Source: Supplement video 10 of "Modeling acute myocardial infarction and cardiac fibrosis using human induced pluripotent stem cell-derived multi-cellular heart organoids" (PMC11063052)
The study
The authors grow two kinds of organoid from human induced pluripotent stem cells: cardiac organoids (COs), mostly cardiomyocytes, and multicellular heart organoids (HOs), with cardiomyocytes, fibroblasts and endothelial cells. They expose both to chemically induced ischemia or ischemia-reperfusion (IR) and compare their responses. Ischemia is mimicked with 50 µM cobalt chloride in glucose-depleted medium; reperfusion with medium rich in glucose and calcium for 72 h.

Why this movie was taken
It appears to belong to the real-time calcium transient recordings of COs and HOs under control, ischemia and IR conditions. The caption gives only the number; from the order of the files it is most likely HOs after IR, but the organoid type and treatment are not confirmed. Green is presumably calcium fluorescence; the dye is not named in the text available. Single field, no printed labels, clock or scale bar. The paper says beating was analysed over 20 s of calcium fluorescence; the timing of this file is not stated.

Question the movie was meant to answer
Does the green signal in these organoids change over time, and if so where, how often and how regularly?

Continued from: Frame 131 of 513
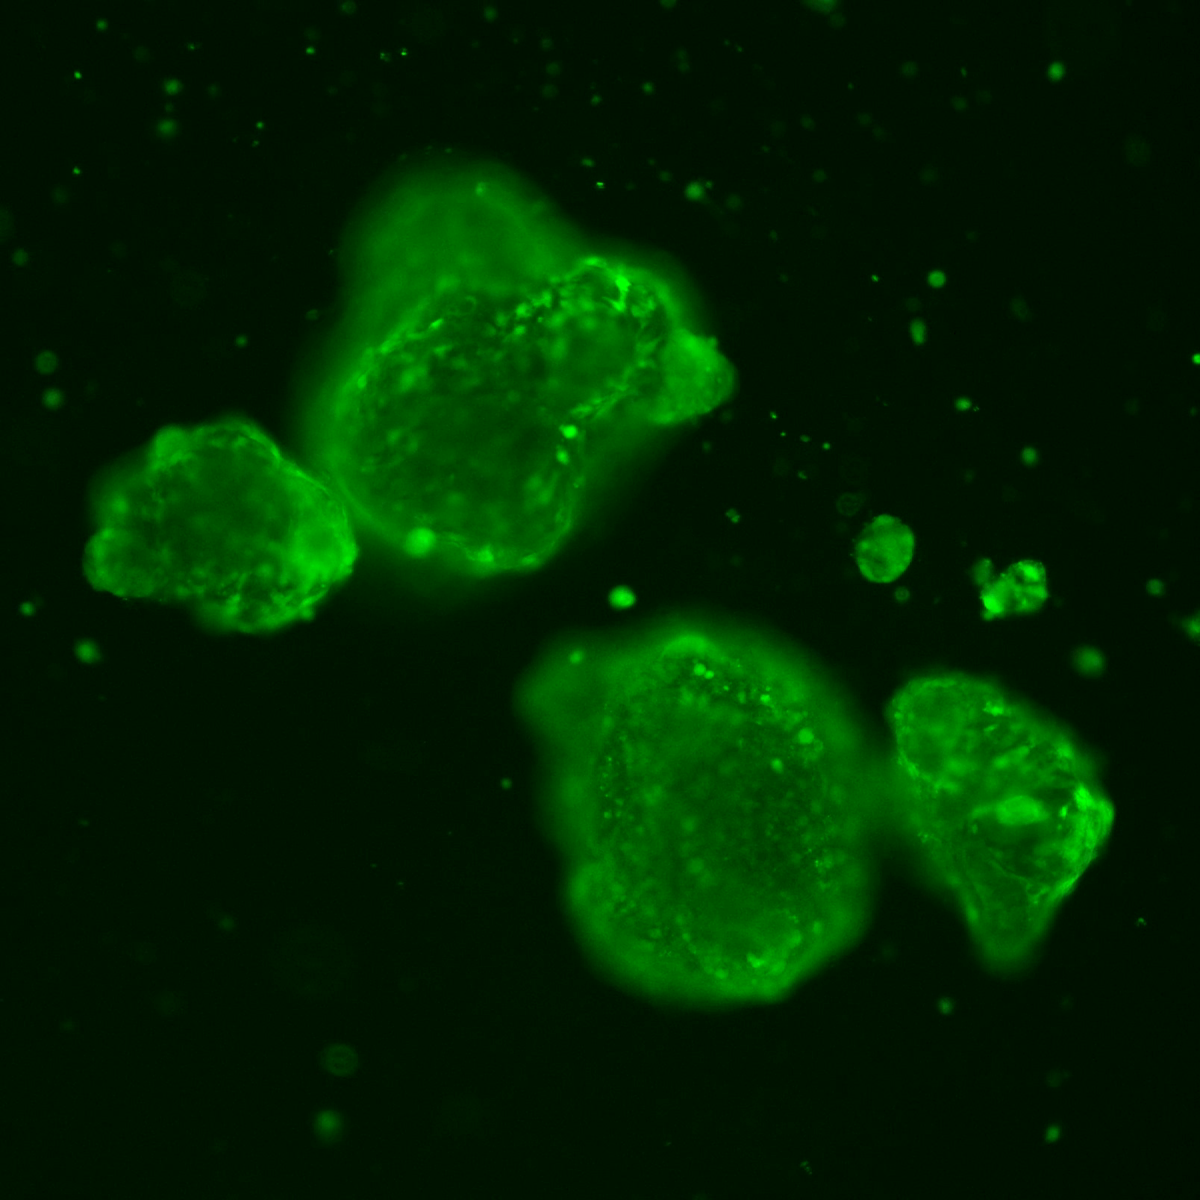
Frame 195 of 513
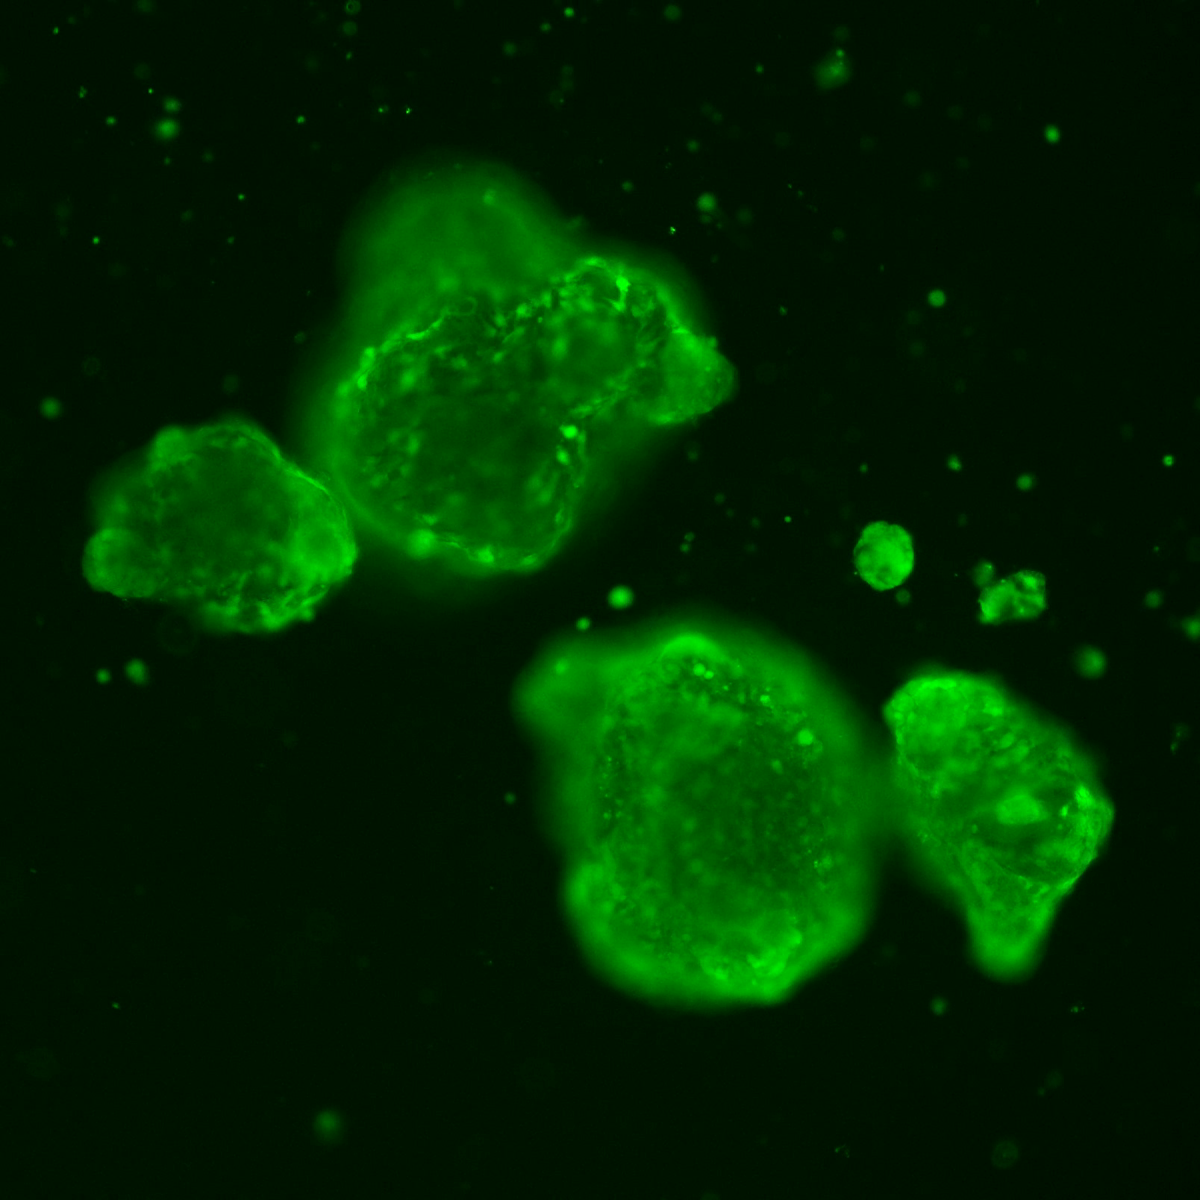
The larger organoid of the lower pair pauses, so its pacemaker is less steady than I assumed. After its upstroke at frame 109 it stays at rest and fires only at frame 175, 66 frames later instead of 50. The same patch beside its centre stays dim.

Its smaller neighbour fires at frame 146 while it rests, and again at 186, close to its 37-frame rhythm. It going first is what independent pacemakers predicted, and the earlier beat did not excite the rested neighbour, arguing against conduction.

The largest organoid beats again 93 frames after its last. Its side lobe glows at frame 136 while the body has hardly changed, and the body follows by 139, the same order as at frames 44 to 47. The lobe also clears calcium before the body again, so lobe origin and a regional difference in recovery both gain support. The smaller upper organoid fires at frame 155, 43 frames after its third beat, while that neighbour is clearing, and is back near rest by 163. The free round cluster fires at 149 and 191, keeping its roughly 43–45-frame rhythm.

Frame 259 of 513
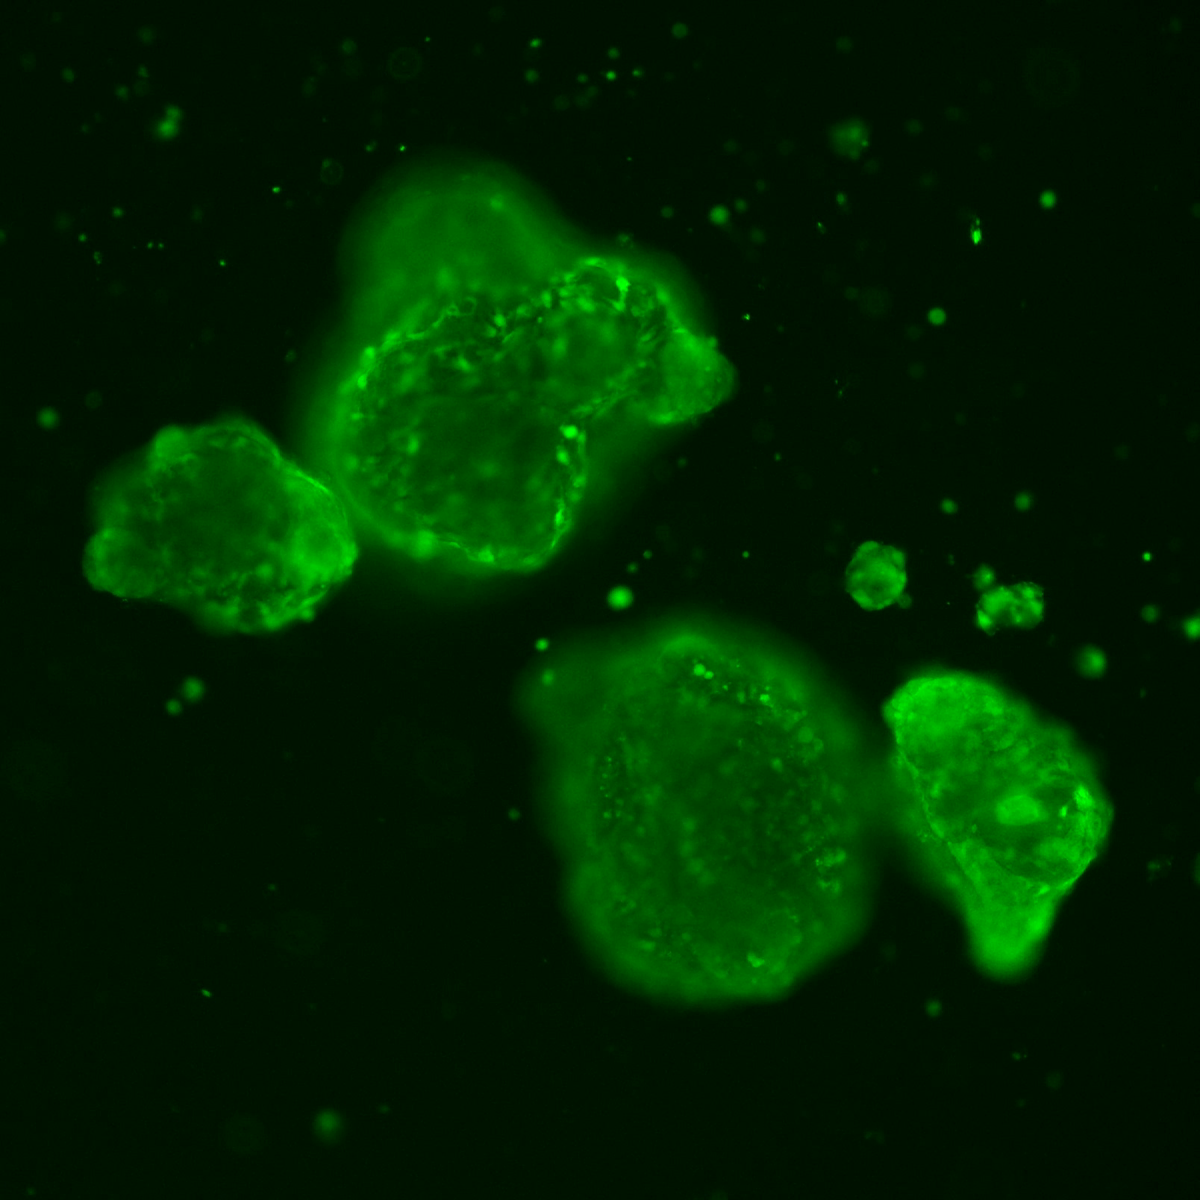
The largest and both lower organoids fire almost together at frame 223, but at different stages of their rise, so one beat triggering the others is not evident. The largest fires 87 frames after its last upstroke, with its side lobe nearly at peak while the body is only about half risen. In the frames before, the lobe's resting signal creeps up while the body's slowly falls; a diastolic calcium rise of this kind accompanies pacemaking in sinoatrial cells (PMC5612473), though the lobe refilling after contraction could look similar.

The larger lower organoid fires only 48 frames after its last upstroke, so its long pause was not a lasting slowdown. That pause was well short of two cycles, which suggests a delayed beat rather than a dropped one. The rim farthest from the other pair again leads. Its smaller neighbour fires at 223 and again at 259, 37 and 36 frames apart, making it notably regular. The latest beat leaves the larger organoid at rest, again arguing against conduction.

The smaller upper organoid fires at frames 197 and 236, 42 and 39 frames after the beats before them, so its rhythm never pauses.

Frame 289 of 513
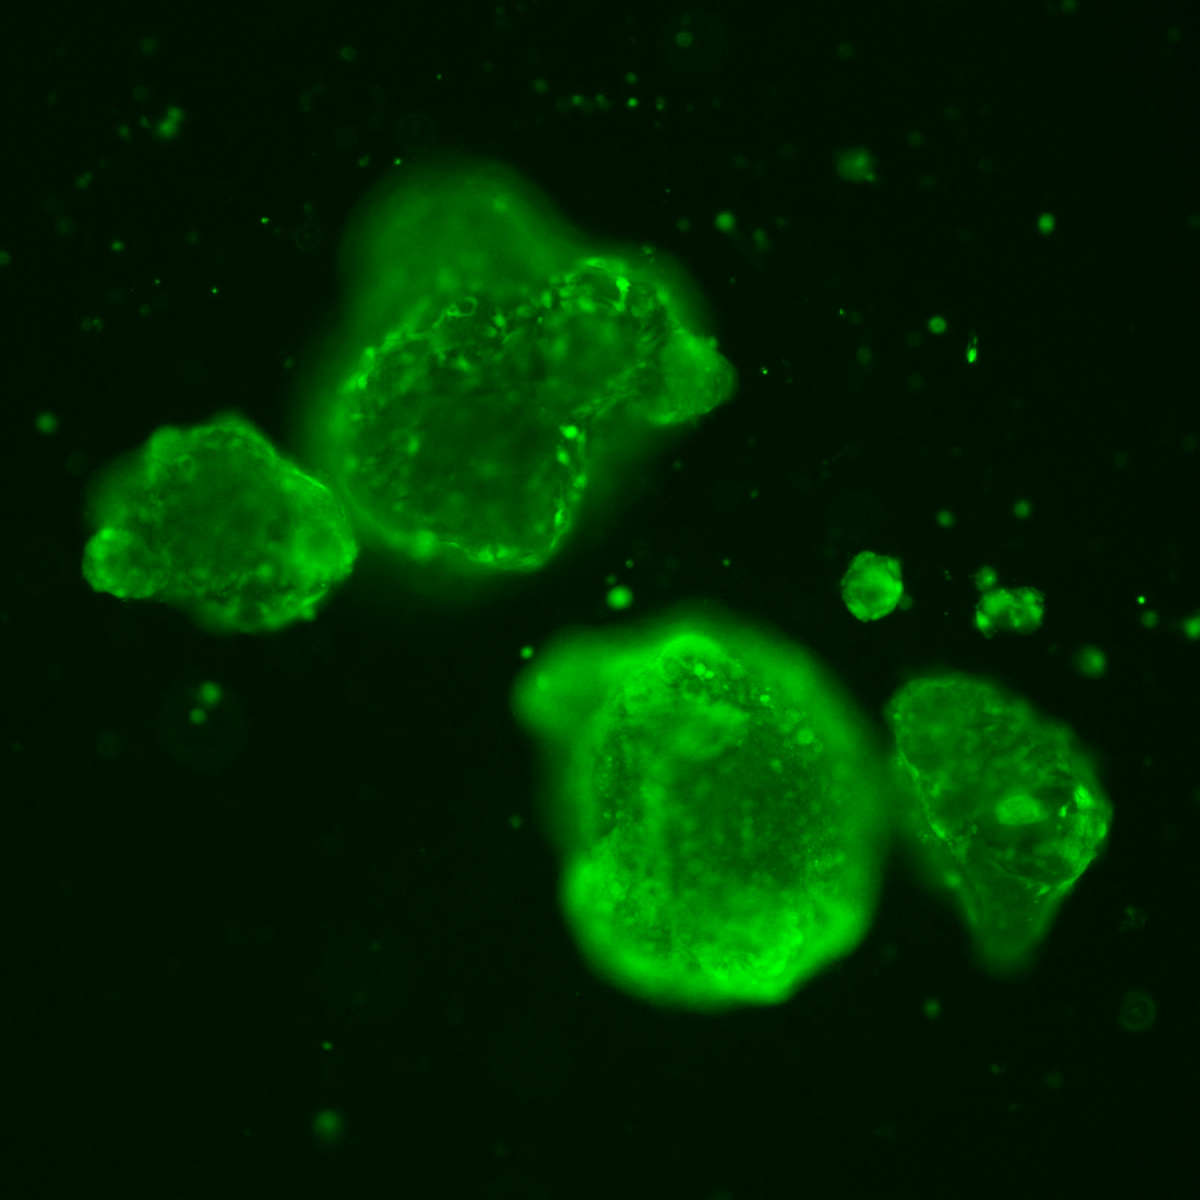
The larger organoid of the lower pair takes another long rest and fires only between frames 284 and 289, roughly 57 to 73 frames after its last upstroke. Its earlier pause was therefore probably not a lone event. After three early beats about 50 frames apart, its intervals now vary, as an unsteady pacemaker or occasional failed excitation could produce. Rim, side lobe and lower end fill with calcium, while the patch beside its centre stays dimmer, as in earlier beats. Its smaller neighbour is bright through frame 264, mostly cleared by 269, then rests; neither organoid's beat promptly triggers the other.

In the smaller upper organoid, the outer lobe brightens and rounds up by frame 279, the body follows by 284, and most of the glow is gone by 289. This again supports lobe origin and fast clearance, at a spacing compatible with its 40-frame rhythm. The free round cluster starts another transient between frames 269 and 279. The largest organoid stays at rest.

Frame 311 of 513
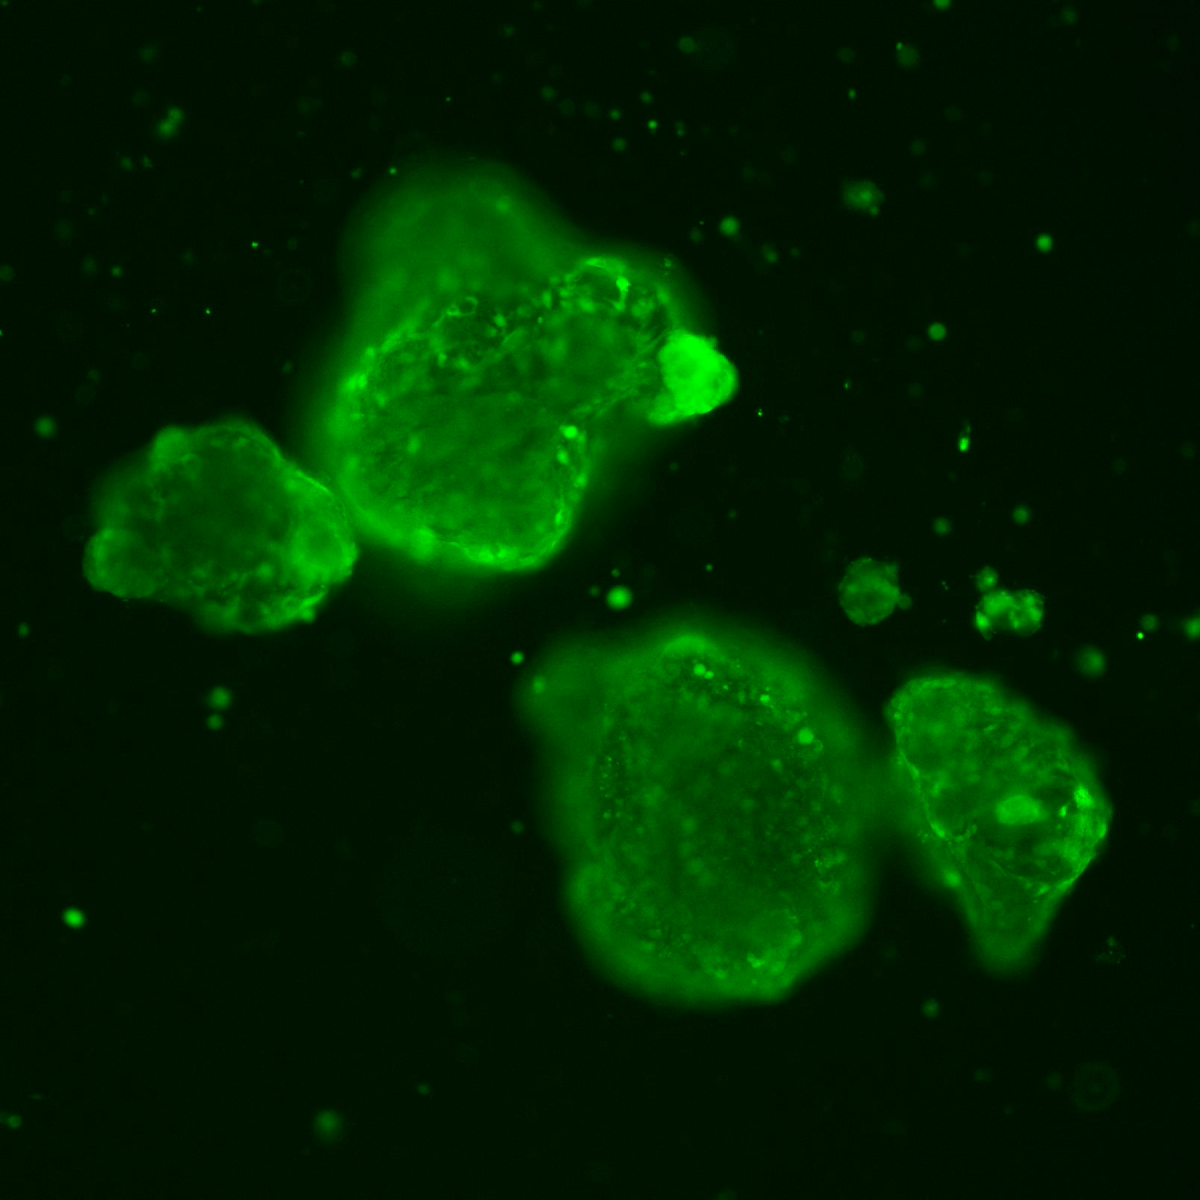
The largest organoid fires another beat, and its side lobe again leads. The lobe is at rest at frame 304 and nearly at its peak by 311, while the body has made only about half to two thirds of its rise, with aligned strands emerging. This repeats the order seen at frames 44 to 47 and 136 to 139, strengthening the case for a pacemaker in the lobe, though slower or weaker release in the body remains possible. Its last upstroke was about 88 frames ago, so it stays slow but fairly regular. The smaller organoid touching it remains at rest so far.

In the lower pair, the smaller organoid fires at about frame 296, brightest at both ends, and is fading by 304. This follows its larger neighbour's upstroke by about 8 frames, but also fits its own 37-frame rhythm, so conduction is not needed. The larger one steadily clears its calcium. The free round cluster holds its transient until about frame 302, then dims.

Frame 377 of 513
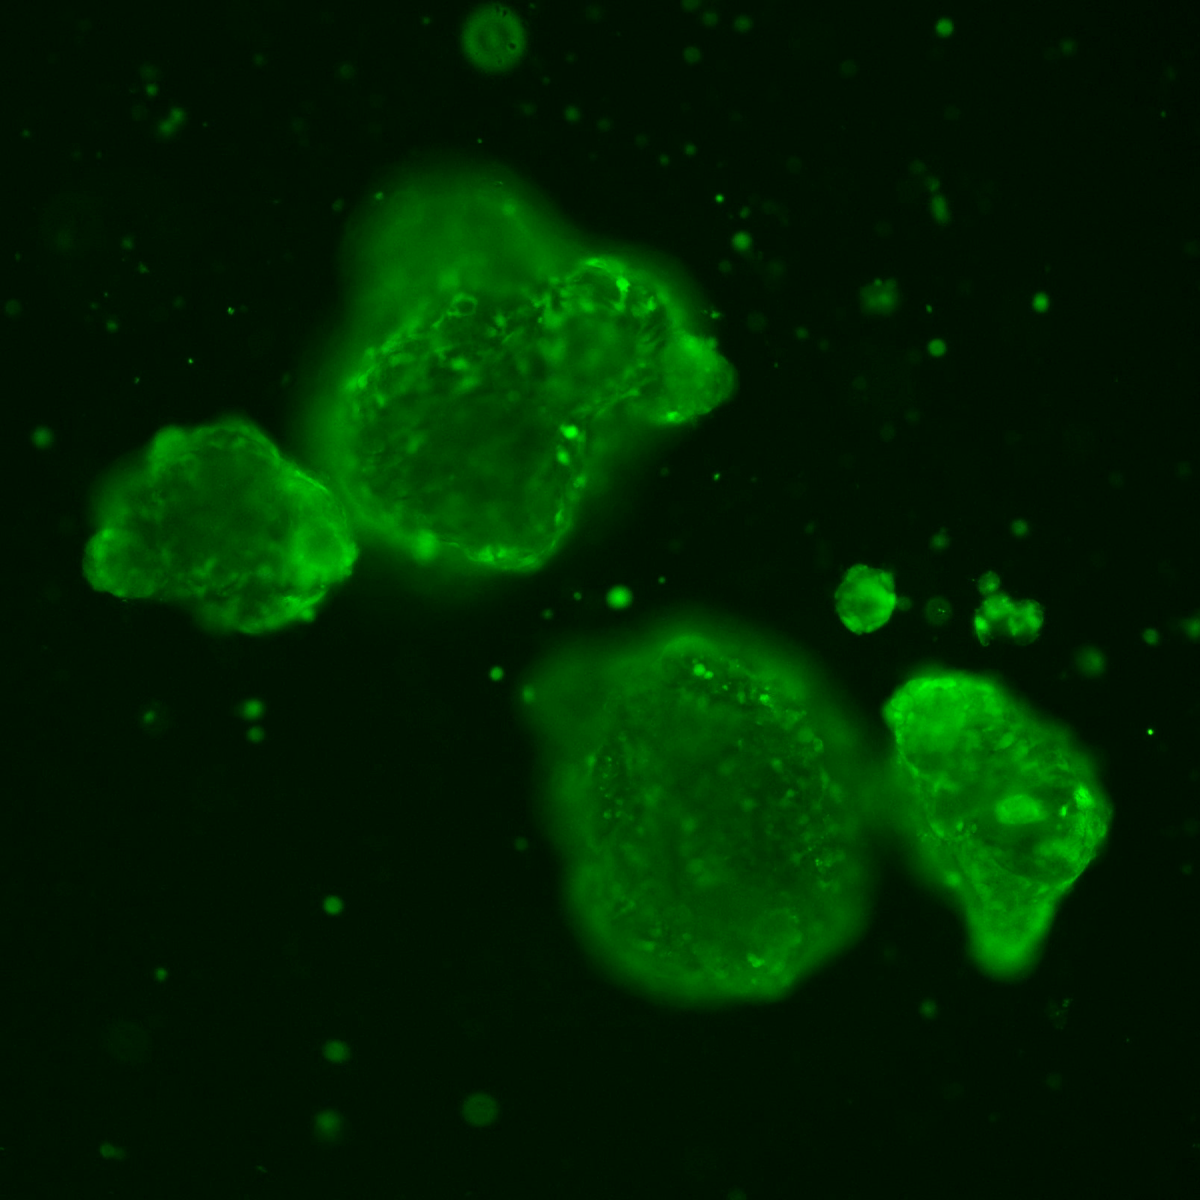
The smaller organoid of the upper pair beats twice, in the windows 311–322 and 355–366, compatible with its roughly 40-frame rhythm. Both beats are brightest in the outer lobe, and its upper margin rises into a peak each time and flattens at rest, strengthening the case for contraction. The first beat follows the largest organoid's upstroke, but the second comes while that neighbour rests, so conduction is not needed. The largest organoid completes its beat: its body is bright at frame 322, the lobe again clears ahead of it by 333, and both then rest.

The smaller lower organoid fires by frame 333 and again by 377, still close to its 37-frame rhythm. Its larger neighbour fires by 344, roughly 44–60 frames after its last beat, so the long pauses remain intermittent.

The free round cluster also fires by 322 and 366, sharing its last three sampled windows with the distant smaller upper organoid, probably because their independent rhythms are similar.

